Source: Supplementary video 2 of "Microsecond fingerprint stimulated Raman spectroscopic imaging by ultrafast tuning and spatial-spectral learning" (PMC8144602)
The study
The authors build a fast stimulated Raman scattering (SRS) microscope that records a vibrational spectrum at each pixel without any dye, and use a neural network trained on fixed cells to remove noise from the fast images. They apply it to cultured cells, mouse brain tissue and bacteria.

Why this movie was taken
It is part of the live-cell test on Mia PaCa-2, an aggressive human pancreatic cancer line. No drug treatment is stated for this movie. It is a single panel showing the network-denoised signal at 1650 cm-1, where both protein (amide I band) and the C=C bonds of lipid acyl chains contribute, so one channel carries both; lipid droplets are the lipid structures of interest. Colour codes intensity only, from black through purple and orange to pale yellow. Clock in seconds, top left: 0 to 171 s, 96 frames, 1.8 s apart. There is no scale bar, and the field size is uncertain.

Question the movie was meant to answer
What do the lipid and protein signals in living cells do over about three minutes?

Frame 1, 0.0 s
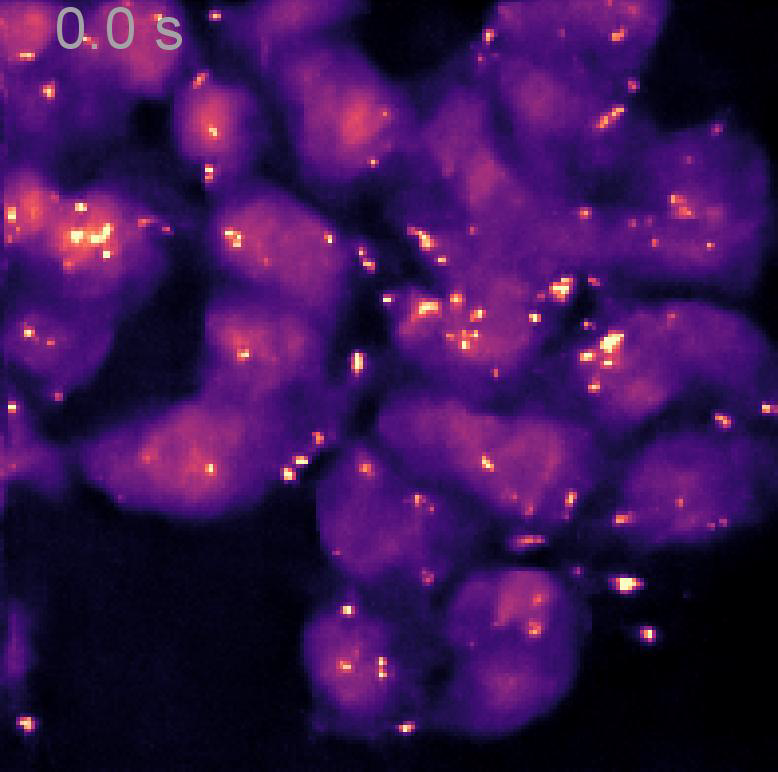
These are living Mia PaCa-2 pancreatic cancer cells, growing as a crowded patch and imaged without dye through their own chemical bonds. At 1650 cm-1, protein amide bonds throughout the cytoplasm and nucleus give a broad signal, and the C=C bonds of unsaturated acyl chains add to it wherever lipid is concentrated. The compact intense spots are therefore most likely lipid droplets: cores of triglyceride and cholesteryl ester under a phospholipid monolayer. In other cells, droplets bud from the ER, store fatty acids for membranes and fuel, jiggle in the crowded cytoplasm, and are sometimes hauled along microtubules by dynein and kinesin.

At the start the cells are rounded to polygonal and closely apposed, and their lipid stores differ: a few hold tight droplet clusters, while many have only one to a few scattered spots. Broad protein-rich zones within some cells could be nuclei, nucleoli or simply thicker cytoplasm; this channel cannot separate them. Some spots lie in the dim gaps between cells, probably in thin cell margins, though shed lipid or debris is possible.

The next three minutes test whether droplets move or regroup while cell bodies hold still; synthesis and breakdown of stored lipid would usually take longer. One frame cannot show motion.

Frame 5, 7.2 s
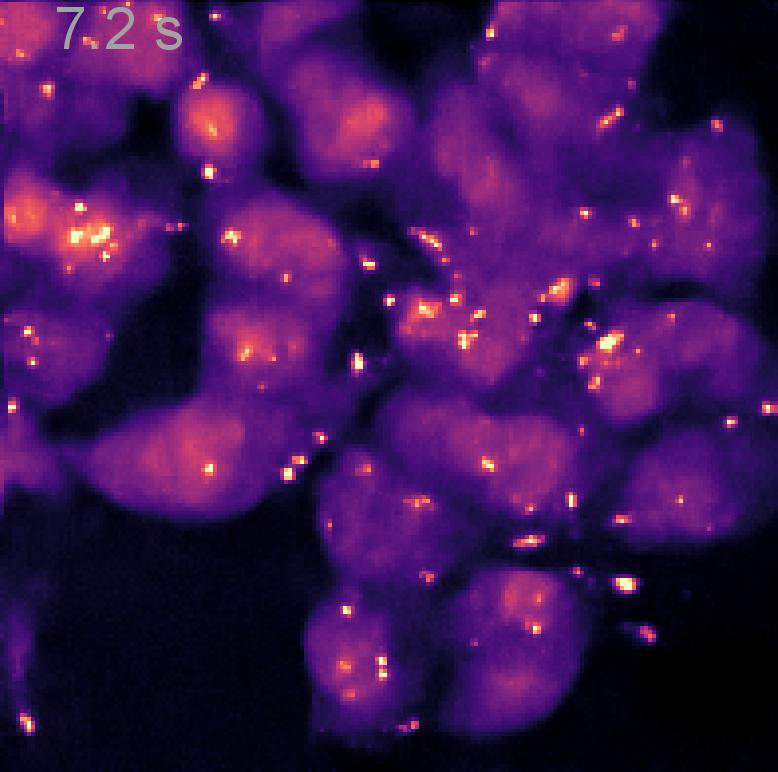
The cells are keeping their bodies still while their small lipid stores shift, so over these seconds the activity is probably mostly intracellular movement. In the polygonal cell near the centre of the left group, one droplet-like spot at the margin fades away over about 5 s, while another appears deeper in the same cell within 1.8 s and stays. The cell just below it also gains two faint spots that persist. Such quick gains and losses are better explained by droplets moving through the thin focal plane than by triglyceride synthesis or lipolysis, and I cannot tell whether any two spots are the same droplet.

The larger clusters mostly hold their positions with small internal rearrangements, perhaps because crowding, ER contacts or the cytoskeleton confine them. No droplet yet makes a clear long, directed run that would point to motor transport. A few cell bodies give a slightly stronger diffuse signal, but a small focus change could do that without any protein gain.

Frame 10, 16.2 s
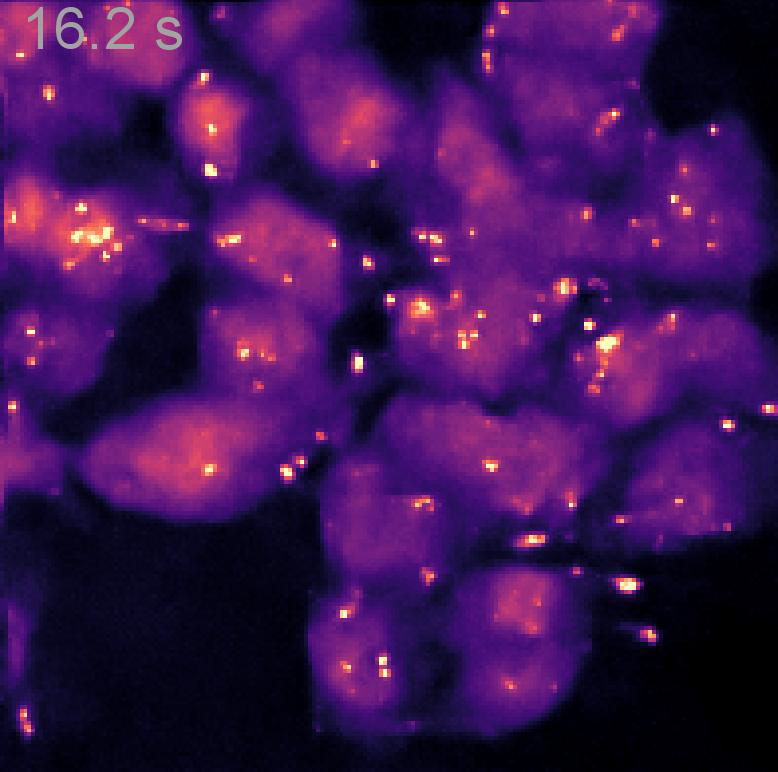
The cells are still rearranging their lipid stores locally, and in several places the droplets now fall into lines. In the lipid-rich cell of the right-hand group, scattered spots beside the main cluster become a short chain leading away from it by about 12.6 s. Between the cluster-bearing cell at the left and its neighbour, a pair of spots grows into a row, probably along a thin cell margin or process. Microtubules or ER could align droplets this way, but I cannot follow one droplet along either row, so motor transport remains a guess.

Elsewhere, the lowest right cell loses most of one bright spot while another appears deeper in it. In the polygonal cell near the centre of the left group, the margin spot that had faded is back at the same place and nearly its starting strength by 10.8 s. That quick loss and return at one site fits a droplet bobbing through the focal plane far better than lipid being consumed and remade. Several cell outlines also change subtly; slight focus drift could explain this as well as slow cell shape change. Net synthesis or breakdown is not evident.

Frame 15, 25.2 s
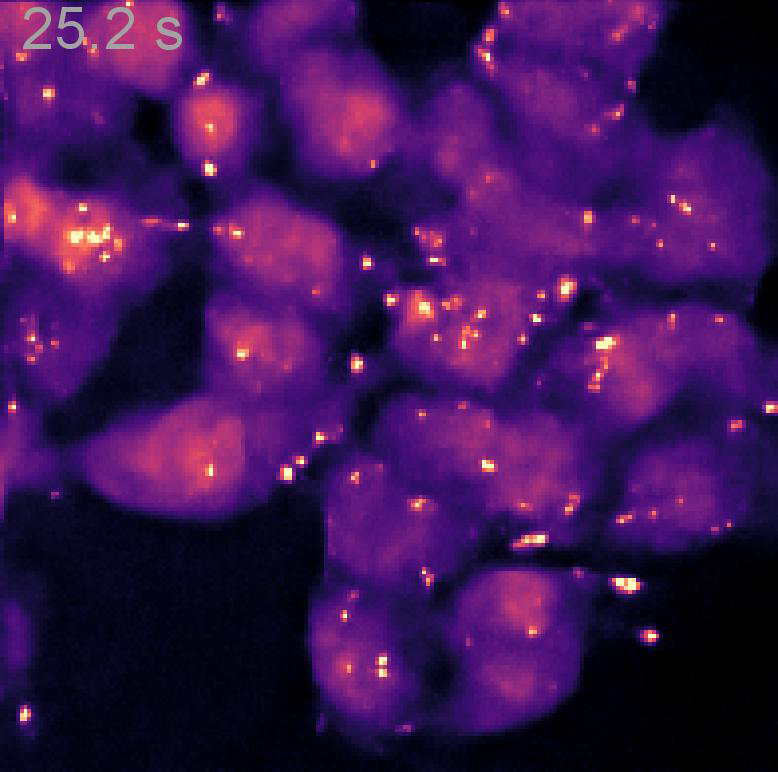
The cells are regrouping droplets over short distances while the larger stores stay put, which suggests a mix of confined and more mobile lipid. In the row between the cluster-bearing left cell and its neighbour, signal fades nearest the cluster and sharpens into one bright spot at the far end by about 20 s, which lasts to 25 s. A droplet sliding outward along a cell process would do this, perhaps on microtubules, but so would one spot leaving focus as another enters. A clearer case begins at the upper margin of the right-edge cell: one compact lipid spot starts to creep steadily along the margin from about 20 s and can be followed from frame to frame.

In the neighbour, the bright marginal pair separates and dims, and the spot on its opposite margin disappears. The chain in the lipid-rich right-hand cell persists, so it is more than a momentary alignment.

The elongated cell at the top centre loses about a tenth of its diffuse signal in its brighter half, more likely through shape or focus change than protein loss. The straight-edged steps in some cell bodies are probably processing artefacts, so I now trust the earlier subtle outline changes less.

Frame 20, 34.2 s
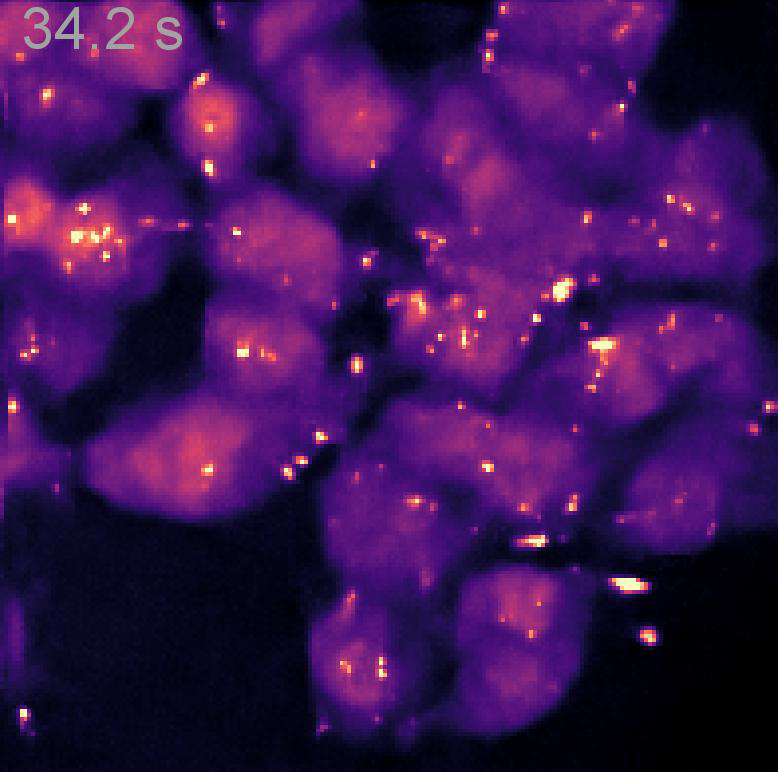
One droplet now makes the movie's first traceable directed run, while most other lipid stores reshuffle locally with no net direction. At the upper margin of the right-edge cell, a compact lipid spot slides steadily one way from about 18 to 32 s, covering about a sixth of that cell's width, then stops and holds. A steady run with a sharp stop fits motor hauling on a microtubule; in other cultured cells, directed droplet runs become rarer when microtubules are disrupted (PMC13400741). The margin itself sliding could look the same.

In the row between the cluster-bearing left cell and its neighbour, the bright end spot dims to a faint trace, so outward transport there gains no support. Weaker spots return beside the bright droplet in the cell below that neighbour from about 27 s, where similar spots had shown at 5-16 s, while the droplet itself barely moves. The lipid-rich right-hand cell keeps its main store, but its chain thins and changes shape, so the store probably has a tethered core with looser droplets around it.

The right-edge cell's interior droplets and some of its diffuse protein signal dim together, which suggests that the cell shifted relative to the focal plane rather than burning its lipid. Compact deposits in nearby gaps hold position, which argues against sideways drift.

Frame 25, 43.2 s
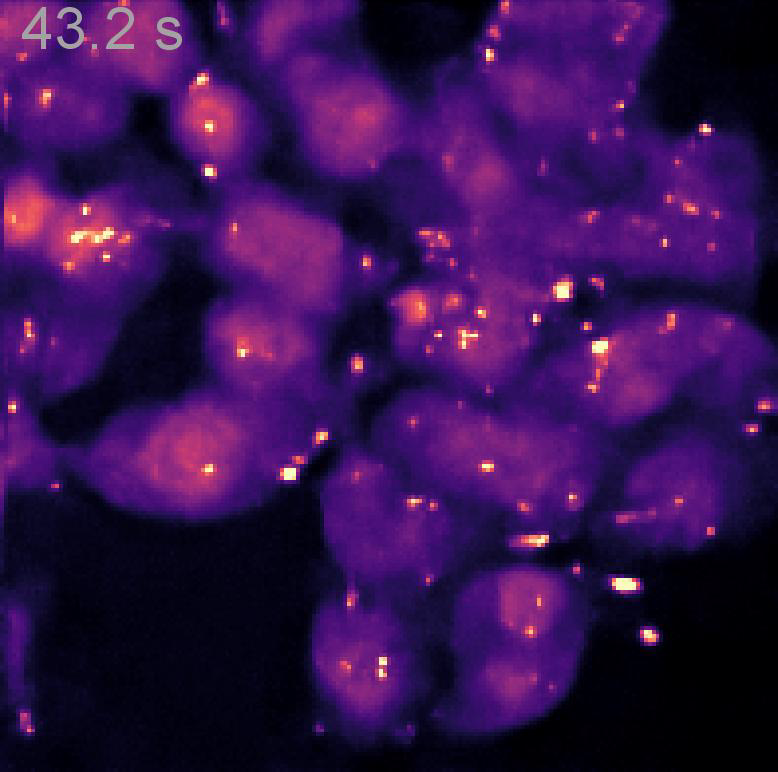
The cells keep redistributing droplets within confined stores, and the rows now look temporary. In the lipid-rich right-hand cell, the broad bright store narrows while the thinned chain below it fills into a nearly continuous strand. Droplets passing between core and chain would explain this, as would the store tilting through focus. The left cell's cluster gathers into a tighter row, while the row reaching toward its neighbour fades almost completely, so that alignment probably was not a steady transport track. The droplet that ran along the right-edge cell's margin now stays parked at its new place, so its run was a single short episode.

At the margin of the large lower-left cell, the lowest of three spots swells from about 38 s and the middle one dims by 43.2 s, yet all three remain separate, so droplets may be packing together without any sign of fusion. The weaker spots in the cell below the left cell's neighbour fade again.

At the upper-right cell's margin, a spot that was lit until about 23 s and then dark brightens again at the same site from about 38 s. Such relighting points to a droplet returning to the focal plane, not new lipid synthesis.

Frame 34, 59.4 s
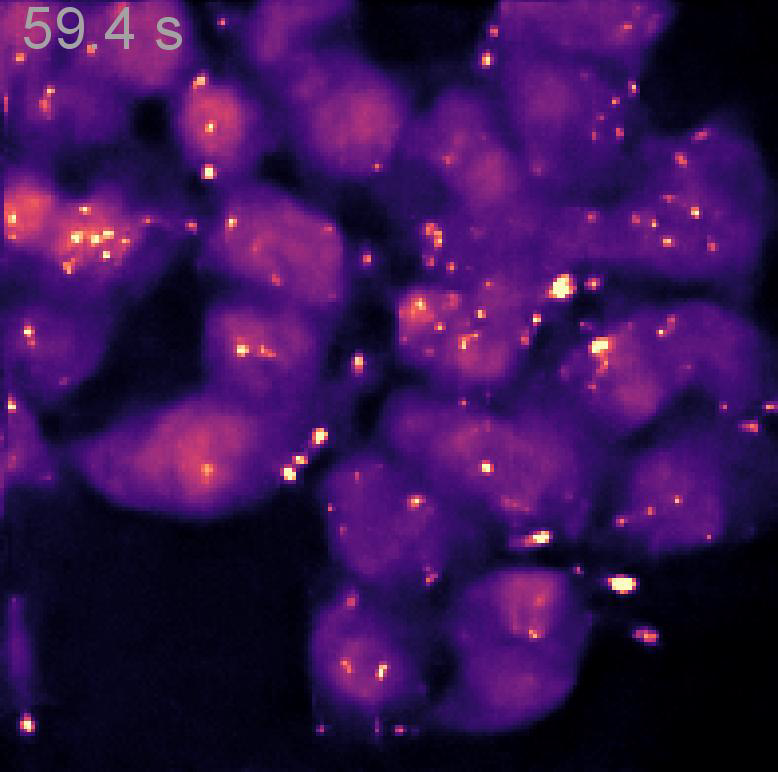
The cells keep reusing the same lipid sites, so several apparent losses were probably droplets moving in and out of the thin focal plane. Spots reappear by about 54 s along the line between the cluster-bearing left cell and its neighbour, which favours a lasting process or thin margin holding lipid, still without evidence of transport along it. The weak signal beside the bright droplet in the cell below that neighbour stays faint.

At the large lower-left cell's margin, the lowest spot returns to its former size as the uppermost one doubles in signal between about 52 and 59 s. The three stay separate, so droplets are probably joining or leaving each group rather than fusing across them. The upper-right marginal spot dims to a faint streak. The droplet parked at the right-edge cell's margin stays where its run ended.

In the central droplet-rich cell, a compact deposit intensifies until about 50 s, then fades by 54 s, while the bent group beside it loosens only at the end. The single droplet in the large cell below holds steady, so focus drift across the whole field is unlikely to explain everything; local droplet movement or cell shape change probably contributes.

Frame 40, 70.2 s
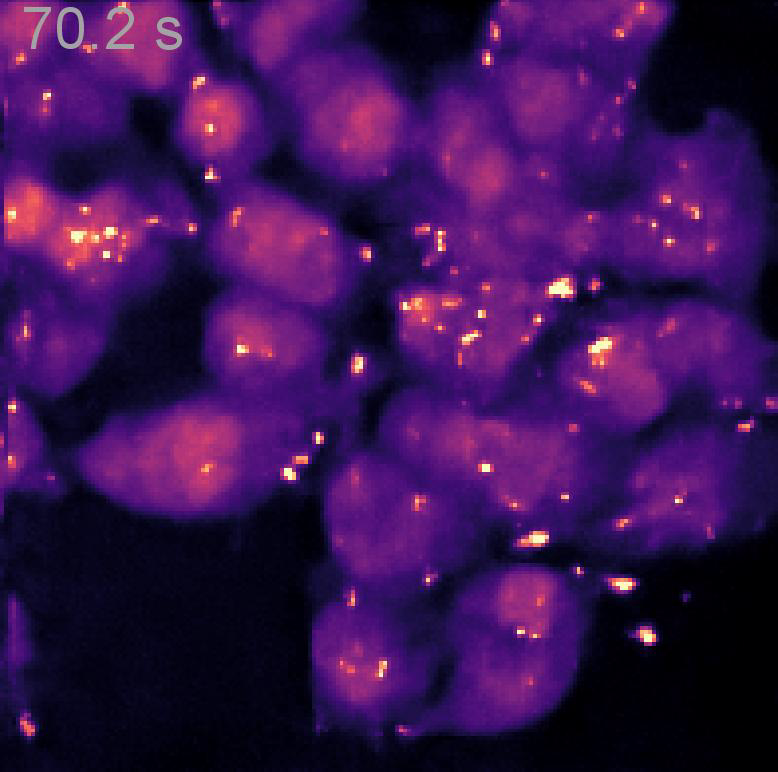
The cells are again rearranging droplets within existing stores, and one cell begins to push out its edge. In the lipid-rich right-hand cell, the chain breaks away from the main store: the strand beneath it shortens from about 63 s, and a separate elongated deposit brightens nearby by 66.6 s and remains. Looser droplets may have slid away from the core, although a tilted chain crossing the focal plane would look similar.

In the central droplet-rich cell, the faded deposit strengthens into a short row, and the loosened group tightens into a bent line from about 64.8 s. This recovery fits packing or focal changes better than lipid turnover. The large cell below gains spots along its lower margin while its single interior droplet stays fixed, so mobility probably differs within one cell. At the right-edge cell's upper margin, the parked droplet creeps back slightly the way it came.

From about 65 s, a short point grows out of the upper-right cell's free margin and the edge beside it draws in, so the margin looks notched. This is probably a protrusion forming at the edge of the patch, because the tip moves outward step by step; diffuse signal also shifts in several cells, so a small focus change may add to it.

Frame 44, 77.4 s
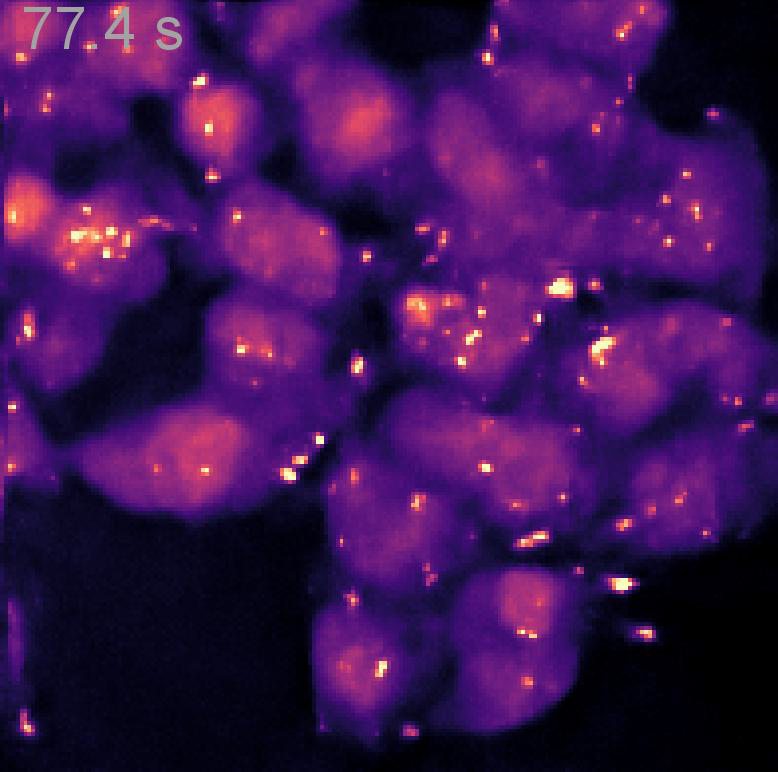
The cells keep packing and loosening lipid within existing stores. In the central droplet-rich cell, droplets at the end of the bent line draw into a separate compact spot by 72.0 s that persists, while the neighbouring deposit changes from scattered points to a dense mass by 77.4 s. Clustering or rotation of a droplet group could do this within seconds; fusion cannot be resolved. The L-shaped group just above weakens over the same period, so one shared brightness change does not explain both.

The separate deposit in the lipid-rich right-hand cell shrinks to a small spot, so my remark that it remains no longer holds. In the row beside the cluster-bearing left cell, the far spot fades while the near lipid stays, again without a traceable run. A spot lights up again on the far margin of the polygonal cell at the centre of the left group from about 72 s, where lipid had sat at the start.

At the upper right, the point keeps extending and the bay beside it deepens, while a lipid spot brightens at its tip by 73.8 s. A thin protrusion carrying lipid at its end explains this better than focus alone, since edge and tip move in opposite directions.

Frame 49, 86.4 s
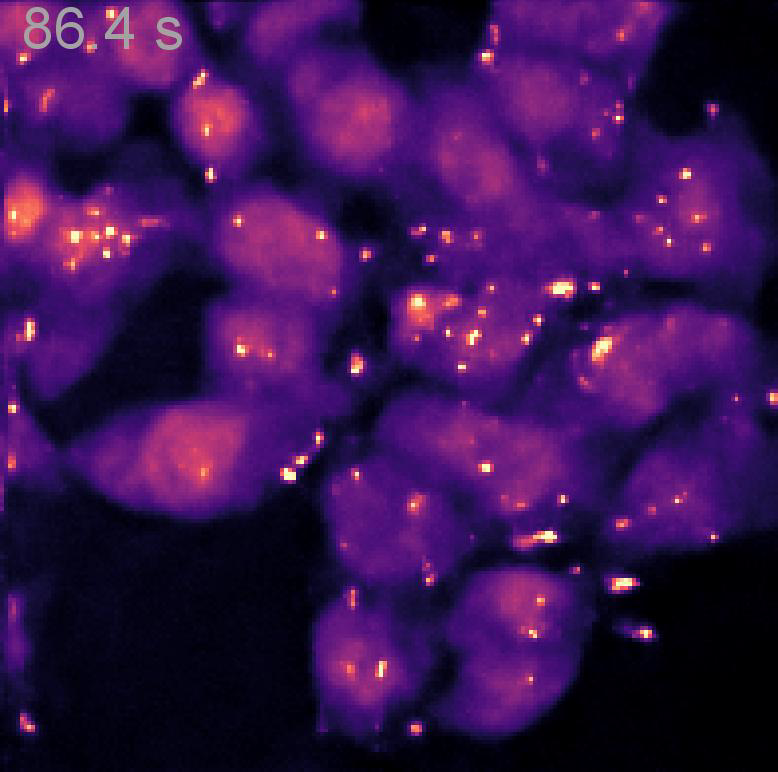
The cells keep moving lipid among established sites, and marginal droplets are now the clearest example. In the polygonal cell at the centre of the left group, the relit spot on the far margin steadies from 79.2 s, and another strengthens at the lower corner at about the same moment; both remain through 86.4 s. Because both sites held lipid earlier, droplets drifting back into focus fit better than new triglyceride. At the upper right, the protrusion lengthens until about 85 s and the lipid spot stays at its tip, so the tip has advanced about a sixth of the cell's width in some 20 s. The droplet parked at the right-edge cell's upper margin fades almost completely by 86 s.

Just above the central droplet-rich cell, the L-shaped group opens into separate spots, with a further one beside it. Within the cell below it, the compact end deposit weakens while small spots show nearby, so these clusters are probably loose gatherings rather than fused droplets. The lipid-rich right-hand cell keeps its main store but nearly loses the remains of its chain.

In the two-lobed lowest right cell, the sharply bounded protein-rich zone spreads and softens as droplets beside it change position. A shift in cell height would explain both; protein change need not be involved.

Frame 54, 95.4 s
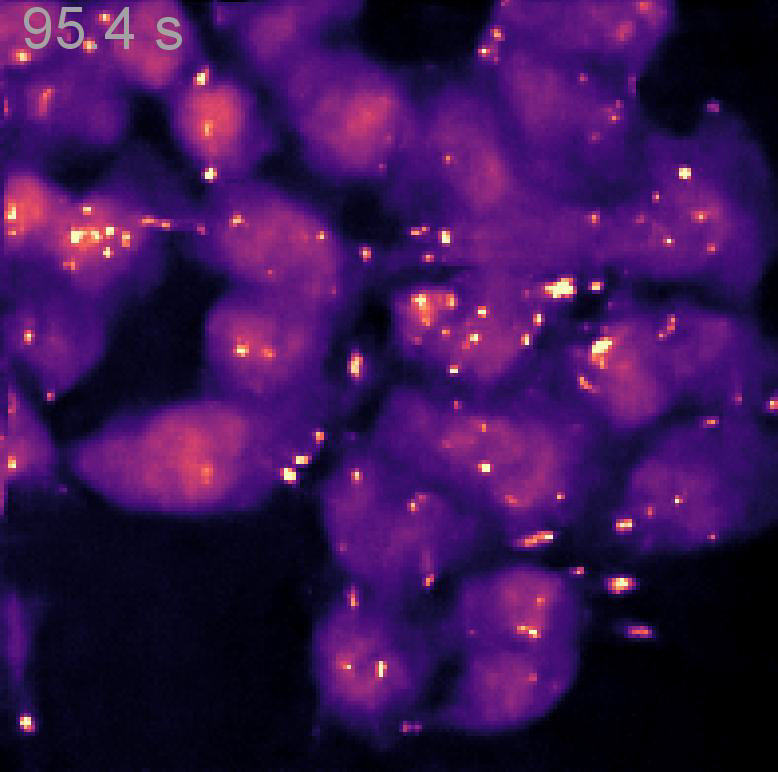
The cells keep cycling lipid through established sites, and one marginal droplet appears to reverse its earlier run. At the upper margin of the right-edge cell, the parked spot has faded, and a spot appears about a fifth of a cell width back along the same margin by about 93 s. A very faint trace between the two places at 86-92 s suggests that one droplet slid back while out of focus, though two droplets cannot be excluded. Travel both ways along one path fits cargo on a microtubule, or a margin that itself shifts.

In the lipid-rich right-hand cell, the nearly lost chain refills as a curved strand beneath the stable main store by about 90 s. A second short row strengthens stepwise across the same cell, while the protein-rich zone beside the store becomes narrower and more distinct. This joint change suggests that the cell is also shifting in height.

From about 92 s, the row from the cluster-bearing left cell extends as a thin, beaded line to its neighbour, supporting a persistent process or margin. The neighbour keeps its far-margin spot while its lower-corner spot weakens, so these droplets change independently. The upper-right protrusion stays extended with its lipid tip. None of this requires net synthesis or breakdown.

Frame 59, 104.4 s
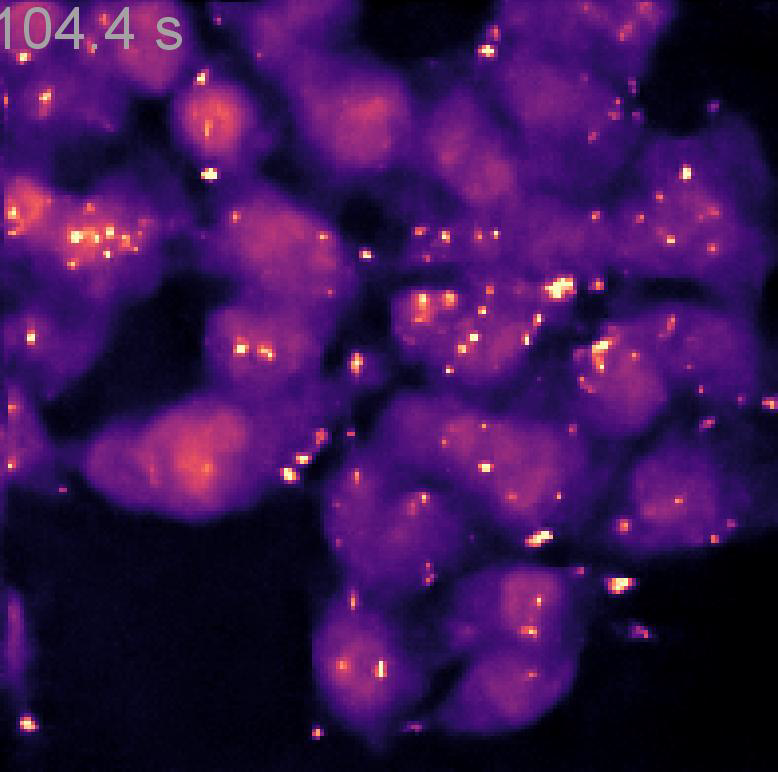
The cells are still rearranging droplets locally, while several also seem to be sampled at a slightly different height. In the two-lobed lowest right cell, the upper protein-rich zone regains a clear edge from about 100.8 s. Broad inner zones also become more distinct in the large lower-left cell and the elongated top-centre cell. Sharpening in separate cells favours a small shared focus change over protein gain. The lower-left cell's tapered end draws in slightly, so limited retraction is also possible.

Focus alone does not easily explain the varied lipid changes. The line from the cluster-bearing left cell nearly vanishes by 104.4 s, as spots remain at its near end; I cannot tell whether droplets slid back. In the cell below its neighbour, the weak signal beside the fixed bright droplet strengthens by 99.0 s and stays. In the central droplet-rich cell, a second spot joins an interior droplet from 100.8 s. The lipid-rich right-hand cell's chain breaks up beside its retained store, again fitting a stable core with looser droplets rather than lipid breakdown.

